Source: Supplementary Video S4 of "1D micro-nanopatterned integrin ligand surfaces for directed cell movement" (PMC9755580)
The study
The authors make 10 µm-wide adhesive stripes of gold nanoparticles carrying the integrin-binding peptide c(-RGDfE), spaced 50, 80 or 100 nm apart, with PEG blocking adhesion elsewhere. They film single fibroblasts on the stripes to test how ligand spacing affects adhesion and movement.

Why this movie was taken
It follows focal adhesions in live REF52 rat embryonic fibroblasts stably expressing YFP-paxillin, an adhesion protein. Cyan most likely shows YFP-paxillin, as in the paper's figure; the magenta channel is not explained. Single panel, 60x oil objective, widefield DeltaVision microscope. The methods give one image every 10 min for up to 3 h; this file has 12 frames, with a printed clock running from 00:00 to 01:50 (read as h:min). Scale bar 50 µm. The video has no descriptive caption, so its number comes from the file name, and the ligand spacing of this cell is not known.

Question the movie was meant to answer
How do paxillin adhesions at the two ends and along the cell body change over time, and does the cell move along the stripe?

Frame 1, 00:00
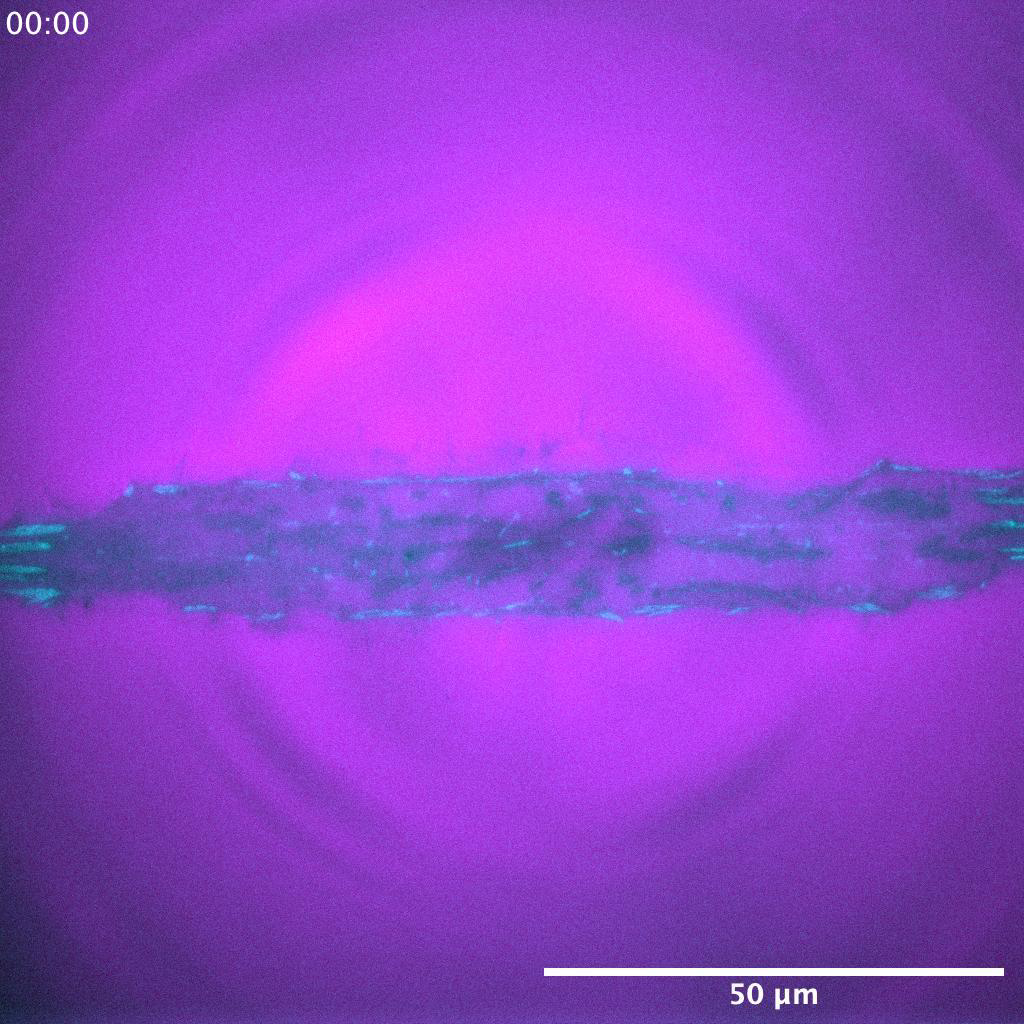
This fibroblast is stretched along a narrow adhesive track, gripping it through integrins that bind RGD peptide on gold nanoparticles, while the surrounding PEG offers no foothold. Inside the cell, clustered integrins recruit talin, vinculin and paxillin and couple to actomyosin bundles. In fibroblasts generally, tension helps these clusters mature into elongated focal adhesions, and movement requires new adhesions at an advancing end and release at the other. Ligand spacing matters because clustering is known to weaken when ligands lie beyond roughly 60–70 nm apart. The movie tests whether this cell remodels its grip and moves.

At the start the cell is spread and anchored at both ends, with no clear front or rear. YFP-paxillin marks thick, parallel adhesions several micrometres long at each end, aligned with the stripe, as expected if stress fibres pull along the cell's axis. Thinner adhesions line both lateral margins, probably where the cell holds the stripe's edges, and small dots and short streaks lie beneath the body. The cell spans the whole field, over 110 µm, so its true tips may lie outside view. The second channel resembles interference reflection; if so, dark patches under the cell suggest close membrane–substrate contact, but that is a guess.

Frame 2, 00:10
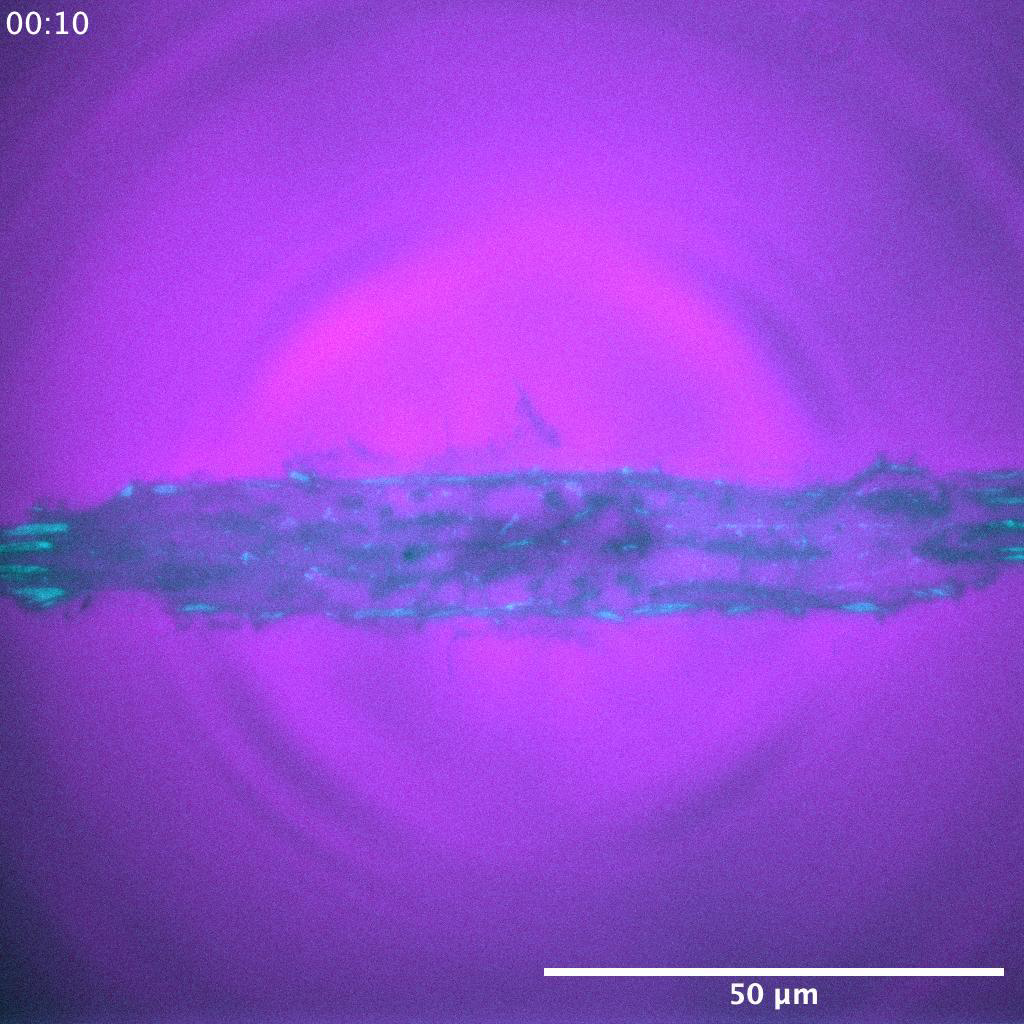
The cell holds its grip at both ends while starting to enlarge it at the left. The thick YFP-paxillin adhesions keep their alignment, and their inner tips shift toward the body by about half a micrometre at most, too little over one step to call sliding or growth. Above the uppermost left plaque, a small, faint paxillin spot has appeared where membrane has spread a few micrometres, probably because integrins have found ligand under the advancing edge. Most marginal adhesions persist. The dots and short streaks beneath the body shift in pattern, suggesting that smaller contacts are more dynamic, but a ten-minute gap is too coarse to follow each one.

Thin membrane protrusions have changed along both sides, with new wisps and flaps reaching out beyond the margins. They carry no clear paxillin clusters, as expected if actin can push the membrane outward but integrins find no ligand to anchor it. So most of the side edge is active without gaining ground, and the cell body shows no net movement along the stripe.

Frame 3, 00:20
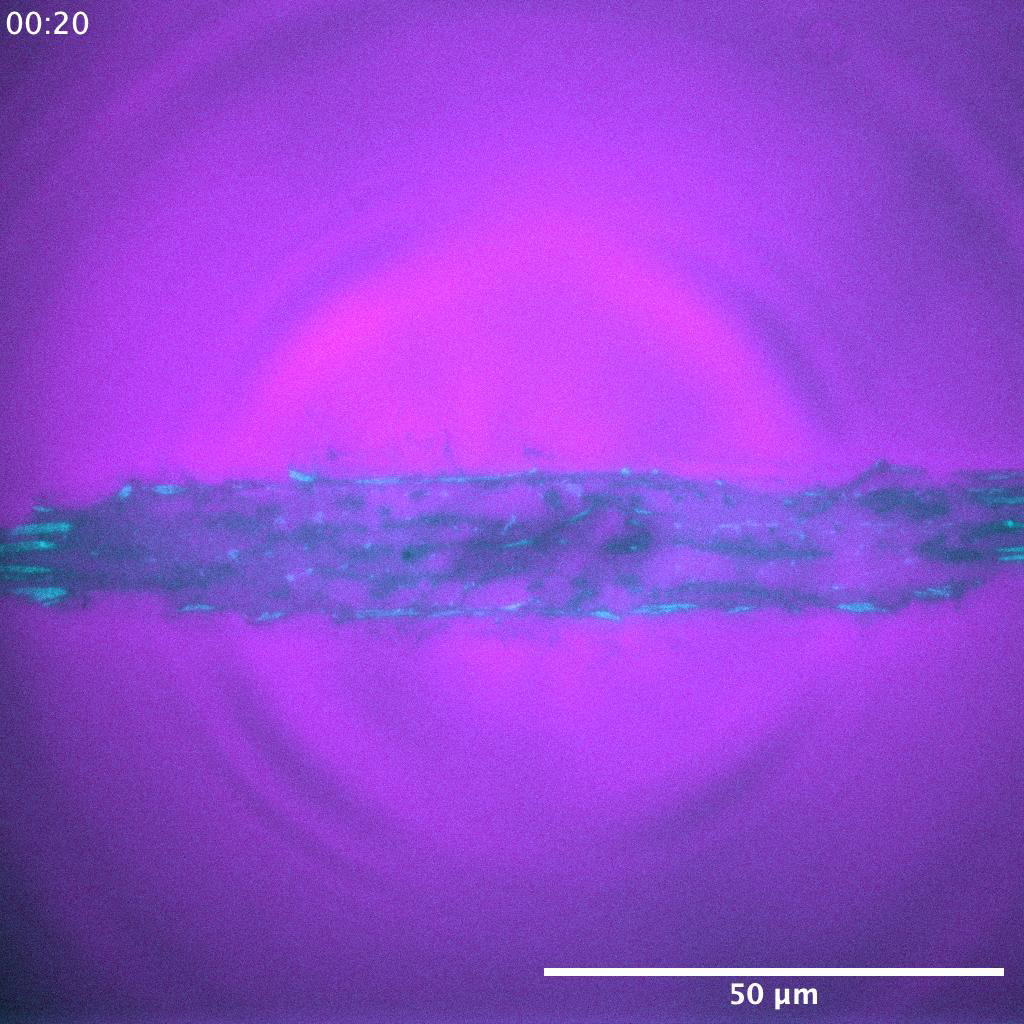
The fibroblast pulls back most of its unsupported side protrusions while building a new anchor at the left end. The wisp that reached roughly 9 µm out has collapsed to a stub, and the thin flap on the opposite side has largely gone. Protrusions that last less than about ten minutes suggest that actin pushes the membrane out but, without integrin anchorage, the edge is drawn back. By contrast, the spot above the uppermost left plaque has lengthened to about 1.5 µm and brightened, and the membrane edge beside it has spread outward, so this advance is holding.

The other thick end plaques stay in place within about half a micrometre. Near the right end, paxillin along the peaked flap has faded almost to background and the edge beyond it is beginning to dip inward, so that corner is losing hold. Beneath the left half of the body several dots appear to have moved 1–2 µm toward the left end, so some of the apparent turnover is probably gliding along the stripe. The cell body shows no net migration.

One caution: the marginal adhesions lie about 14–15 µm apart, wider than the nominal 10 µm stripe, so my earlier idea that they mark its edges is uncertain.

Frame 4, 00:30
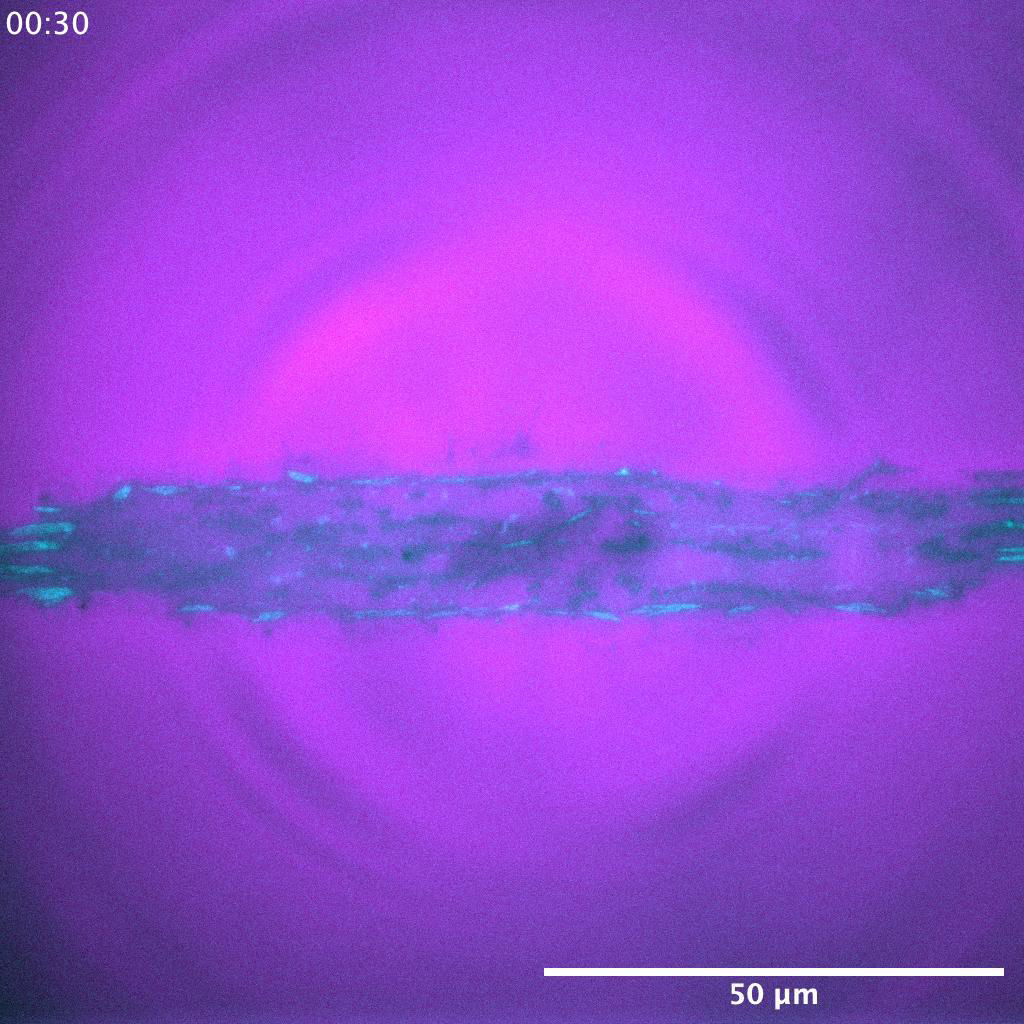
The fibroblast stays anchored, but its grip is not static. At the left end, the lowest thick plaque now lies roughly a micrometre nearer the body than at the start, and its visible outer end has moved inward too, while a nearby marginal adhesion has not shifted. That favours inward sliding or treadmilling of this plaque over simple growth, and over image drift. The young plaque at the top of this end behaves differently: its outer end holds while its inner end extends about a micrometre, so it is growing along the pulling axis.

Most marginal adhesions hold position. Beneath the body, several oblique streaks persist while some dots continue gliding toward the left end, so these small contacts are not all turning over in place. The broad dark patches keep their shape, consistent with stable close contact if that channel is reflection.

Fine side protrusions come and go. Near the right end, the peaked flap survives although the paxillin that lined it at the start has almost gone, and the edge beyond it dips inward more deeply. So the membrane there outlasts its visible adhesion for at least ten minutes. There is still no net migration in view.

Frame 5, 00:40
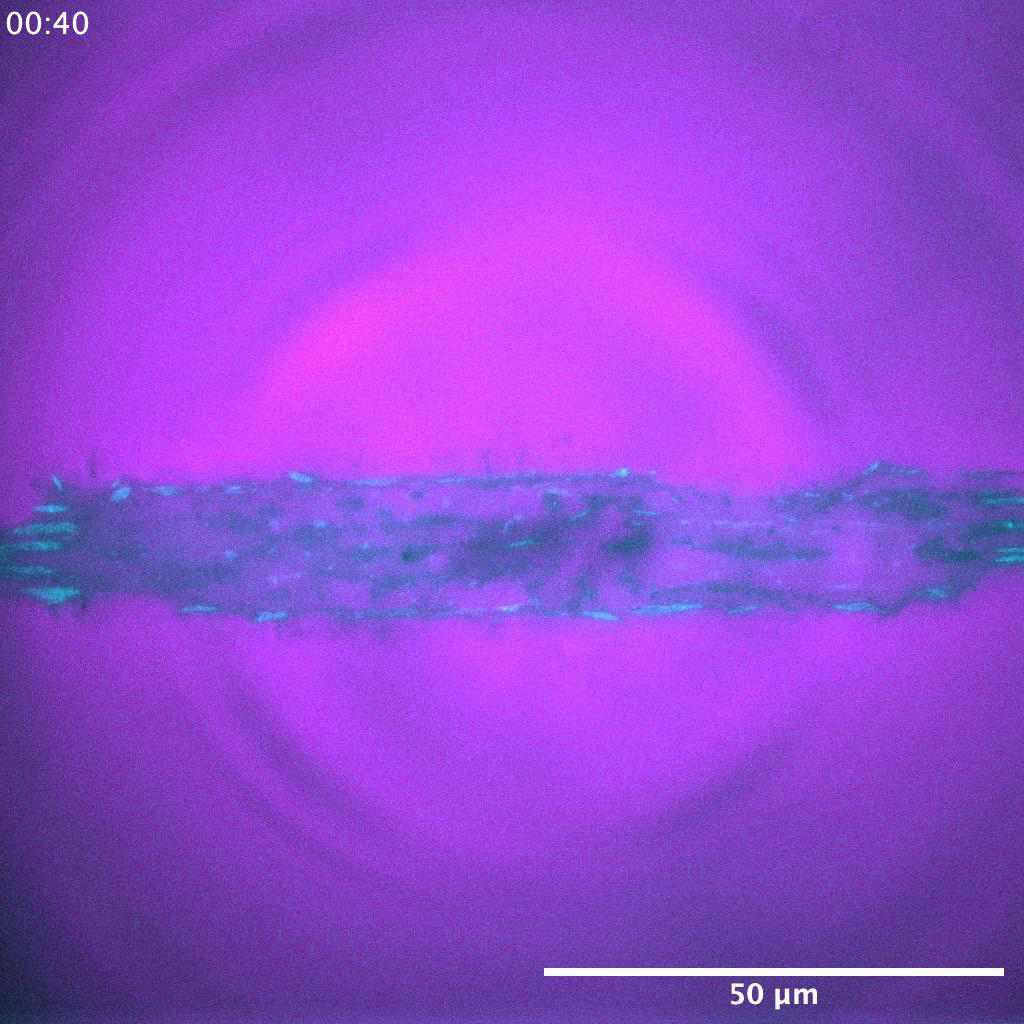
The fibroblast is now turning side membrane into anchored contact. At the left end, the membrane shoulder has advanced about 6 µm along the upper side of the stripe, and a short oblique YFP-paxillin streak has appeared at its new corner, above the young plaque that has been lengthening there. Near the right end, the peaked flap has regained paxillin at its tip and along its outer edge, so it is anchoring again near where it was held at the start. Probably actin pushed the edge out, integrins found ligand there, and paxillin joined the new clusters. Both sites lie roughly in line with the existing upper margin, so these edges may be filling adhesive ground where the cell narrows. My assumption that side protrusions hang over PEG was therefore too simple.

At the left end, the lowest thick plaque has moved a further half micrometre toward the body at both its inner and outer ends, so it keeps sliding or treadmilling, while the young plaque again extends only inward. The upper two of the original plaques look somewhat dimmer as the new contacts strengthen. The cell is widening and redistributing its grip, without visible net migration.

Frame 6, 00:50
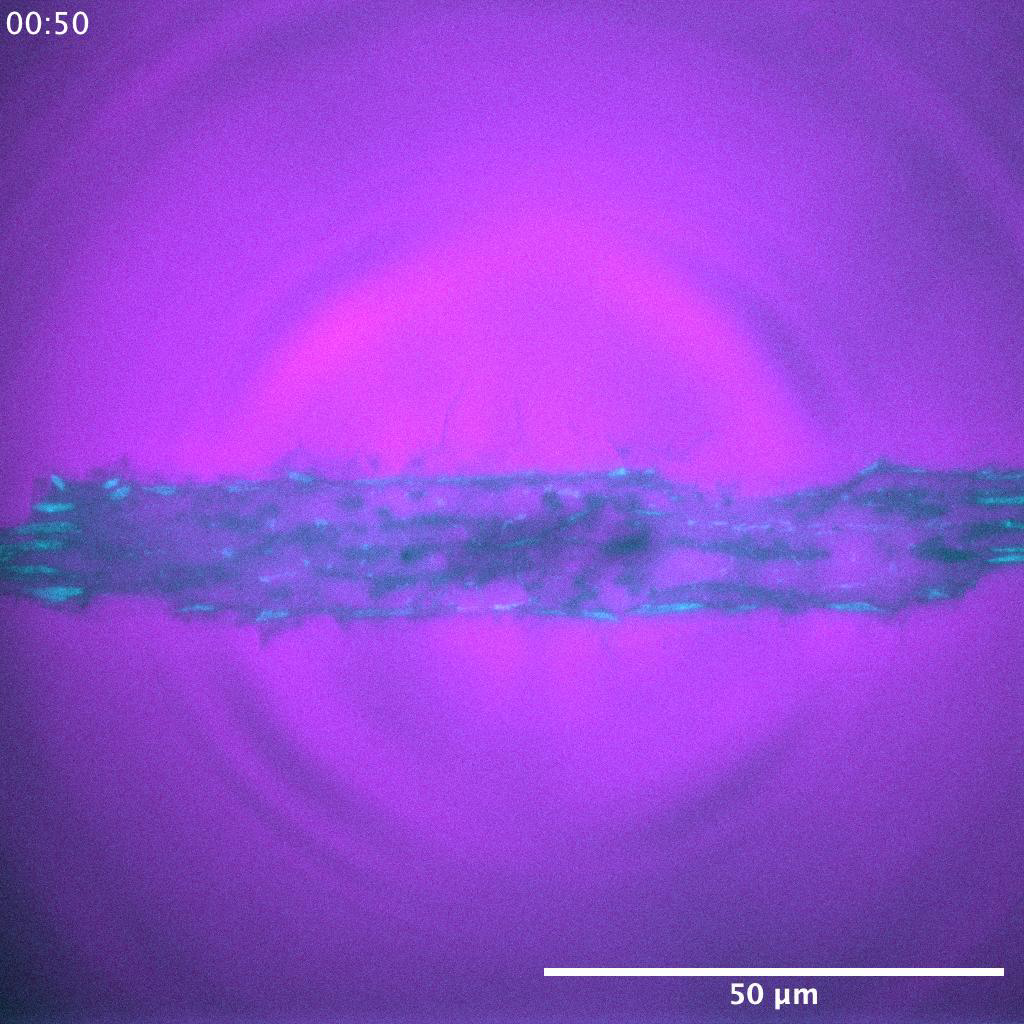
The fibroblast is consolidating its newly gained edges. The oblique YFP-paxillin streak at the left end persists and brightens, and the membrane beside it now fills a squarer corner. Slightly inward along the upper margin, a faint cluster just outside an older plaque has brightened into a distinct adhesion, probably because integrins engaged ligand under the spreading edge and recruited more paxillin. At the right, the peaked flap keeps its tip adhesion, and the edge between it and the cell's end has moved back out by about 1.5 µm, where marginal paxillin looks stronger.

Inner tips of some plaques at both ends reach roughly half a micrometre or more further toward the body. These opposite shifts argue against simple image drift and fit pulling from both sides. The lowest left plaque again moves at its outer end too, so it slides or treadmills, whereas the young plaque above still mainly lengthens; at the right the outer ends are cut off, so the two cannot be separated.

The ragged fringe below has shrunk to a few points without clear paxillin, while fine, filopodium-like threads extend up to about 9 µm above. The end anchors keep their places apart from these slow shifts, so the cell strengthens its grip without visible migration.

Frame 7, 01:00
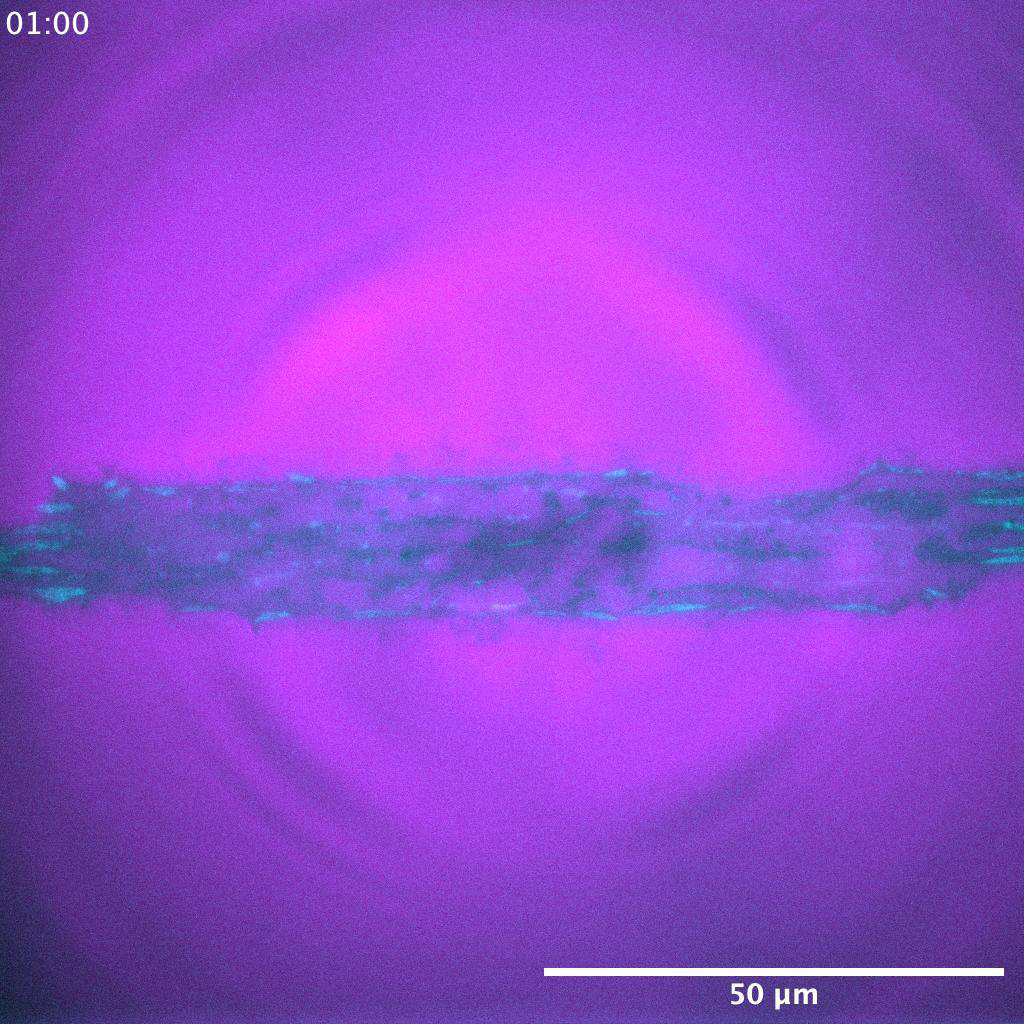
The fibroblast draws its unanchored membrane back to its adhesions. The long threads above the body have gone, the lower spikes have shortened, and the left corner that had squared off now curves inward between the oblique YFP-paxillin streak and the plaque below it. Those two adhesions hold, so they probably act as pinning points between which contractile tension bows the free edge inward. The edge gives back about 2 µm, so most of the recent advance of this shoulder is kept. The peaked flap at the right end, with paxillin along its edge, persists.

Inner plaque tips at the right end again lie roughly half a micrometre closer to the body, and the lowest left plaque moves slightly less, again at both its ends. At the left end, the upper two of the original plaques have now lost roughly half their paxillin signal since the opening. A slight loss of focus may contribute in this frame, but the right-end plaques have not dimmed in parallel, so bleaching or defocus alone is unlikely and local paxillin loss probably occurs as the newer contacts above take hold. Both ends remain anchored, and the cell shows no net migration.

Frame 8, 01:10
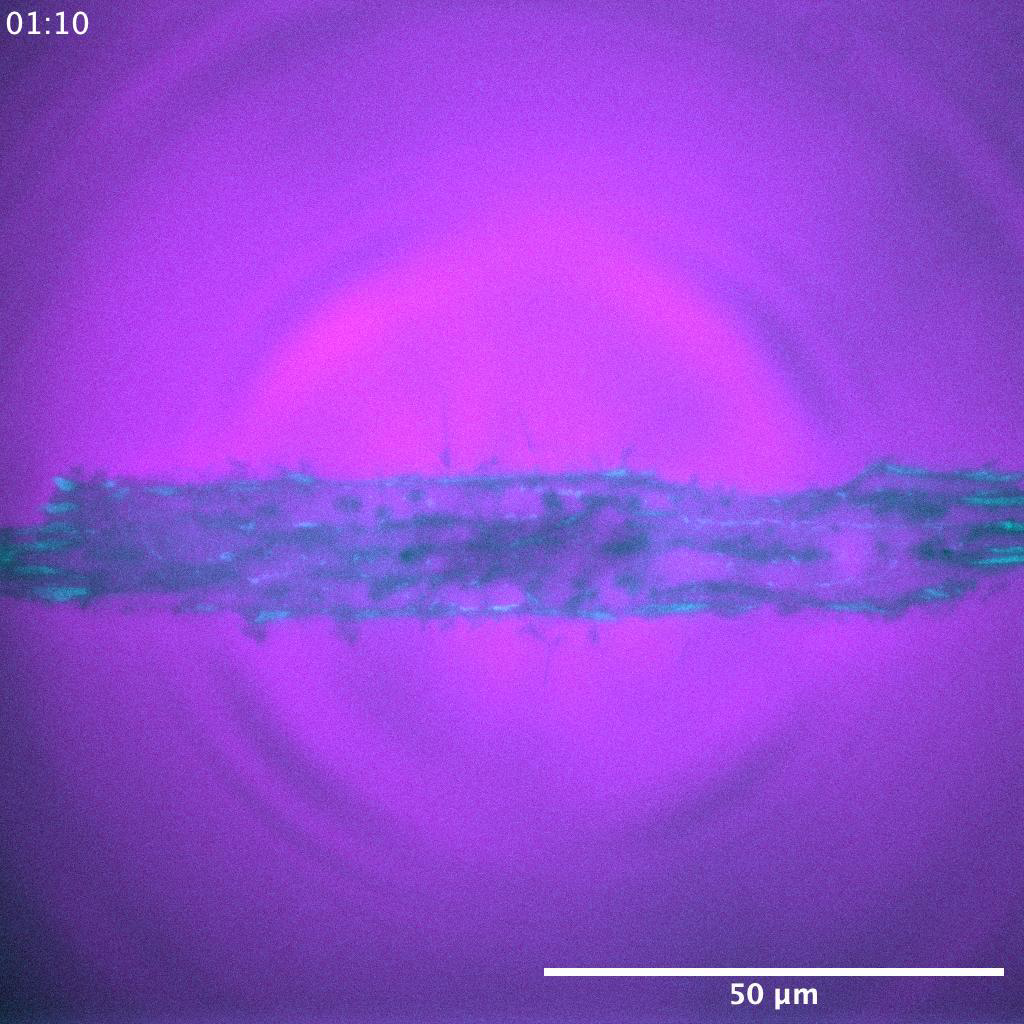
The fibroblast starts pushing out its side membrane again while its anchors hold. Two stubby flaps, each reaching about 3 µm, now project from the lower margin toward the left end, and fine threads rise above and below the mid-body. None carries a clear YFP-paxillin plaque at its tip, so these look like another round of actin-driven probing without lasting grip. The lower-left flaps emerge beside marginal adhesions that have not moved.

At the left end, the newest plaque, at the upper corner, extends almost a micrometre inward while its outer tip barely shifts, which favours growth along the pulling axis over sliding. The lowest plaque is still creeping inward. Between them, the upper two of the original plaques stay dim, so their fading in the last frame was not a one-frame focus effect. At the right end, two plaques extend about a micrometre further toward the body and the paxillin along the flap's upper edge strengthens.

So the same cell loses paxillin from some anchors while reinforcing others, probably as load shifts between them, although nothing here reports force. The broad dark patches beneath the body keep their positions, and the cell still shows no net migration.

